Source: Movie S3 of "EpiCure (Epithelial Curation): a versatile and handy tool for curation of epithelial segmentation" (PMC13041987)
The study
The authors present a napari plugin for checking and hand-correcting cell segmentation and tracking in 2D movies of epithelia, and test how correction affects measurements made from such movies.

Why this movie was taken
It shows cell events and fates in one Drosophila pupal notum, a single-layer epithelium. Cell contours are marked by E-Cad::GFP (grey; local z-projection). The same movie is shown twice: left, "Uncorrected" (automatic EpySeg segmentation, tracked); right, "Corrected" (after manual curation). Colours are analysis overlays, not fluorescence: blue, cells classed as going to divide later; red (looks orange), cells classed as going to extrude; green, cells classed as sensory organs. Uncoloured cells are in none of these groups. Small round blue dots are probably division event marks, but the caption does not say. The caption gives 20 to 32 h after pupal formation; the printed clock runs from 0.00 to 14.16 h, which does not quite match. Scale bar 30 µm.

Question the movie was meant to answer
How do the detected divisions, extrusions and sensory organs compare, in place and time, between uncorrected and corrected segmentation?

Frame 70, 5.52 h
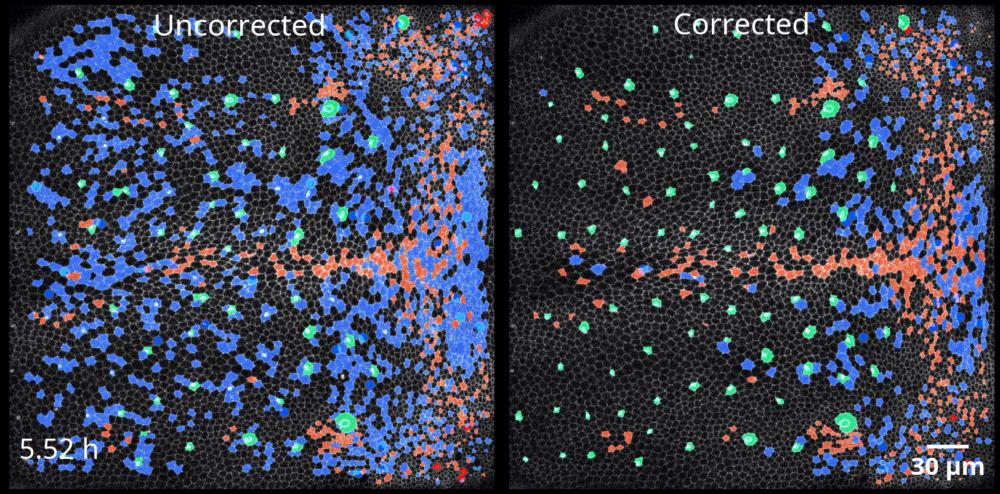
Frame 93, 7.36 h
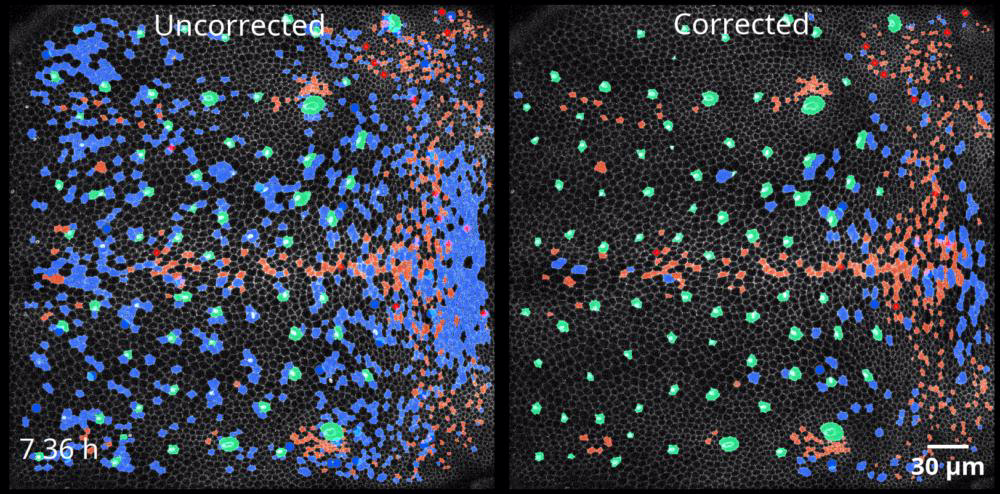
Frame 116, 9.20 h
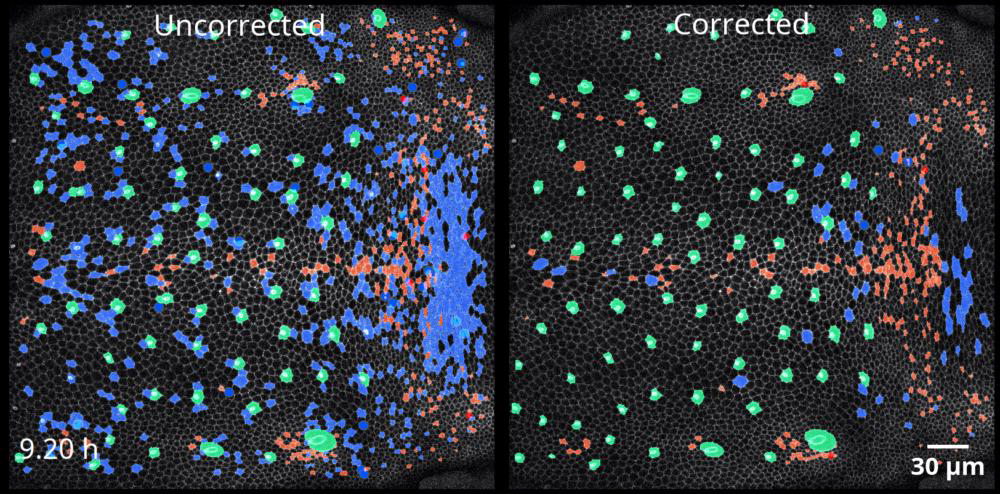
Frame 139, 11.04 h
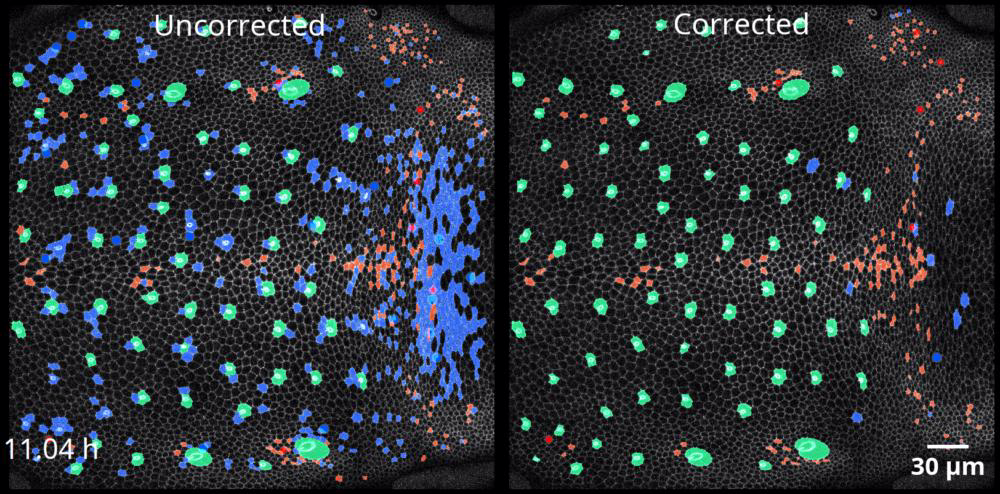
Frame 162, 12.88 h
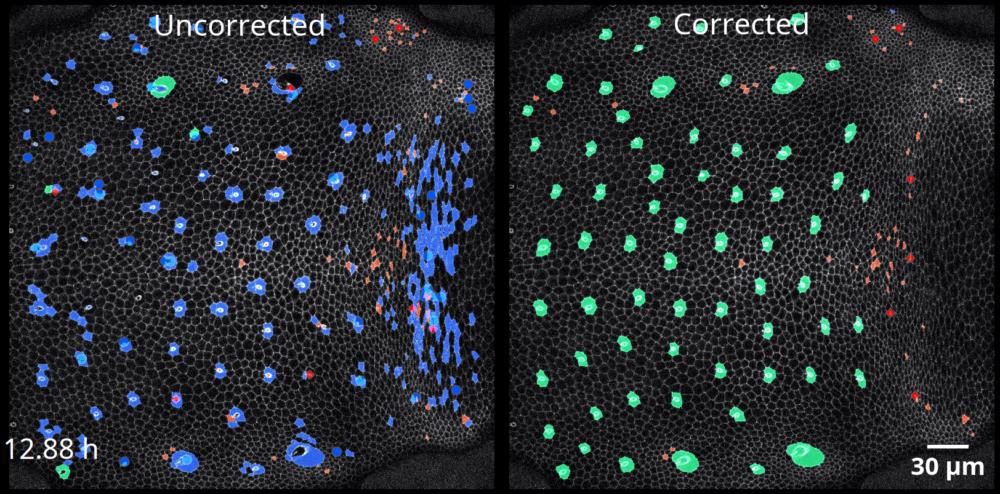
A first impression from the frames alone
A straight band of extruding cells marks a tissue boundary, possibly the future scutum-scutellum suture. The doomed cells make a T: a midline stem and a straight transverse bar. The bar separates the organ-bearing sheet from an organ-free strip of cells stretched across the midline, where the last divisions occur. The arms narrow to nearly single file by about 11 h. By the end the posterior zone is a dense band of narrow, closely packed apices with bright E-Cadherin (seen). The notes treat this as regional loss, but organs, extrusion, cell shape and division all change near one line. Localised extrusion could narrow or help fold tissue at a compartment-like boundary, or compression at a forming fold could cause the extrusion (inference).

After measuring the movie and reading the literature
A transverse band of doomed cells behind bristles
In one developing fly back, cells about to be squeezed out form a crosswise band behind the bristle field, far more often than among equally crowded cells in front of it and, less securely, those behind it; whether the band is the future crease between the two back plates was not tested.

What could not be tested comes first. Whether the band is the future scutum-scutellum suture, and whether extrusion causes or follows folding, needs z-sections, markers, adult landmarks, tension and a caspase block. None is available, and there is one pupa. The claim that cell loss exceeds that behind the band failed in some tests.

What is seen is a band. Away from the midline, 23-32% of cells at its centre are marked to extrude at frames 47-80 and 16-27% at 93, against none 40-120 um in front. Extrusion marks, a separate read-out, place 148 of 207 arm events in its range, though I detected only 773 marks against the 1043 extrusions in Fig 4A. The uncorrected panel and both arms show it.

Parts of the first description need trimming. The band bows by 7-18 um and is several cells wide. The "single file" is mostly depletion: red means extrudes before the movie ends, so it must vanish; cells per 30 um fall from 9.0 to 1.4 while spread falls only from 11.9 to 7.7 um. Late packing is relative, since ridge density peaked at frame 66. Organs stop and elongation begins in front of the band, and late divisions lie behind it, so properties change nearby but not at one line.

Crowding is the obvious cause. I matched density and took each arm's centre from the other arm. In front, the band wins clearly: 25 of 92 against 2 of 85 at frame 47, 20 of 88 against 1 of 80 at 66, 19 of 96 against 2 of 103 at 93; weaker at 116 and not at 127. Behind, it is 20 of 88 against 3 of 61 at 66 and 19 of 96 against 4 of 89 at 93, but not significant at 47 or 127. Many cells behind divide first; leaving them out weakens the contrast at 47 and 66. Centring on the E-Cad ridge leaves it at p 0.03-0.14 at frames 47-116 and 1.0 at 127. Field-wide density predicts fate nearly as well as band position, and better at frames 105 and 127. So position or cell state probably adds to crowding, mainly relative to the front.

The likeliest reading is the posterior domain of a known death pattern. The same laboratory reports caspase susceptibility in the midline and in anterior and posterior bands. A related study left the zone behind the posterior bristles unquantified. Fig 4B shows the T; Figs 2, 3, Sup 4 and Sup 5 do not analyse it. The most relevant apoptosis-pattern paper was unavailable. This is a modest lead.

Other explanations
(1) Crowding alone (0.25). For: band on the density ridge; field-wide density AUC 0.76-0.86; rear contrast not robust. Against: 7 of 359 equally dense cells in front vs 77 of 368 in the band.
(2) Competing fate: cells behind divide first, so fewer can be red (0.3 as part of the rear contrast). For: 0.31-0.39 marked to divide there at 47-66; exclusion weakens the contrast. Against: at 93 it survives (19 of 92 vs 4 of 81, p 0.003).
(3) Extrusion helps form the scutoscutellar groove (0.15). For: location, both arms, co-drift with the E-Cad ridge. Untested: no z, marker, landmark or block.
(4) Compression at an incipient fold drives extrusion (0.2). For: compact cells and bright E-Cad early. Against: density falls from frame 66 while extrusion continues. Stress not measured.
(5) Label or curation artefact for the band itself (0.03). For: censoring explains the narrowing. Against: marks and uncorrected panel agree.
(6) Projection artefact at a fold (0.05). For: late posterior dimming. Against: band precedes it; the DeXtrusion filter keeps most corrected extrusions overall (Fig 4D), not tested by zone.

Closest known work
Nearest opened: PMC13687027 (passages), same lab and tissue: stereotyped death pattern, higher caspase susceptibility in the midline and in bands at anterior and posterior edges, posterior GC3Ai rise at ~24 h APF. Left as new: the density-matched front contrast, the co-drift with the E-Cad ridge, and the geometry, in one pupa.
PMC10323232 (passages): Fig 1A overlays 720 extrusions with AP and LR histograms; image not seen, so it may already show the band.
PMC12992536 (passages): low Hbs/Rst marks zones of loss; death behind the pDC bristles explicitly not quantified.
PMC4811803 (passages): notum maps of division, shape and delamination, 14-28 h; higher posterior division, medial-lateral in the central posterior; no band found in passages.
PMC13047442, PMC13749086 (passages): sulcus genes; no pupal extrusion test found.
Not available: PMC10681125 (Cachoux 2023, apoptotic pattern and apical area; the likeliest prior report), PMC4791483, PMC8222181.

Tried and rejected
Cell area and aspect ratio from S2 colours: labels merge and median area jumps, not used. Density by local minima: totals 4839-5187 vs segmentation 4548-5458. Narrowing as mechanical sharpening: mainly depletion. One line where all properties switch: not supported, elongation begins in front. Band centre from its own red cells was circular; replaced by the other arm and by the E-Cad ridge. The rear contrast was then narrowed. E-Cad ridge as centre failed in the lower arm at 93. First script failed.

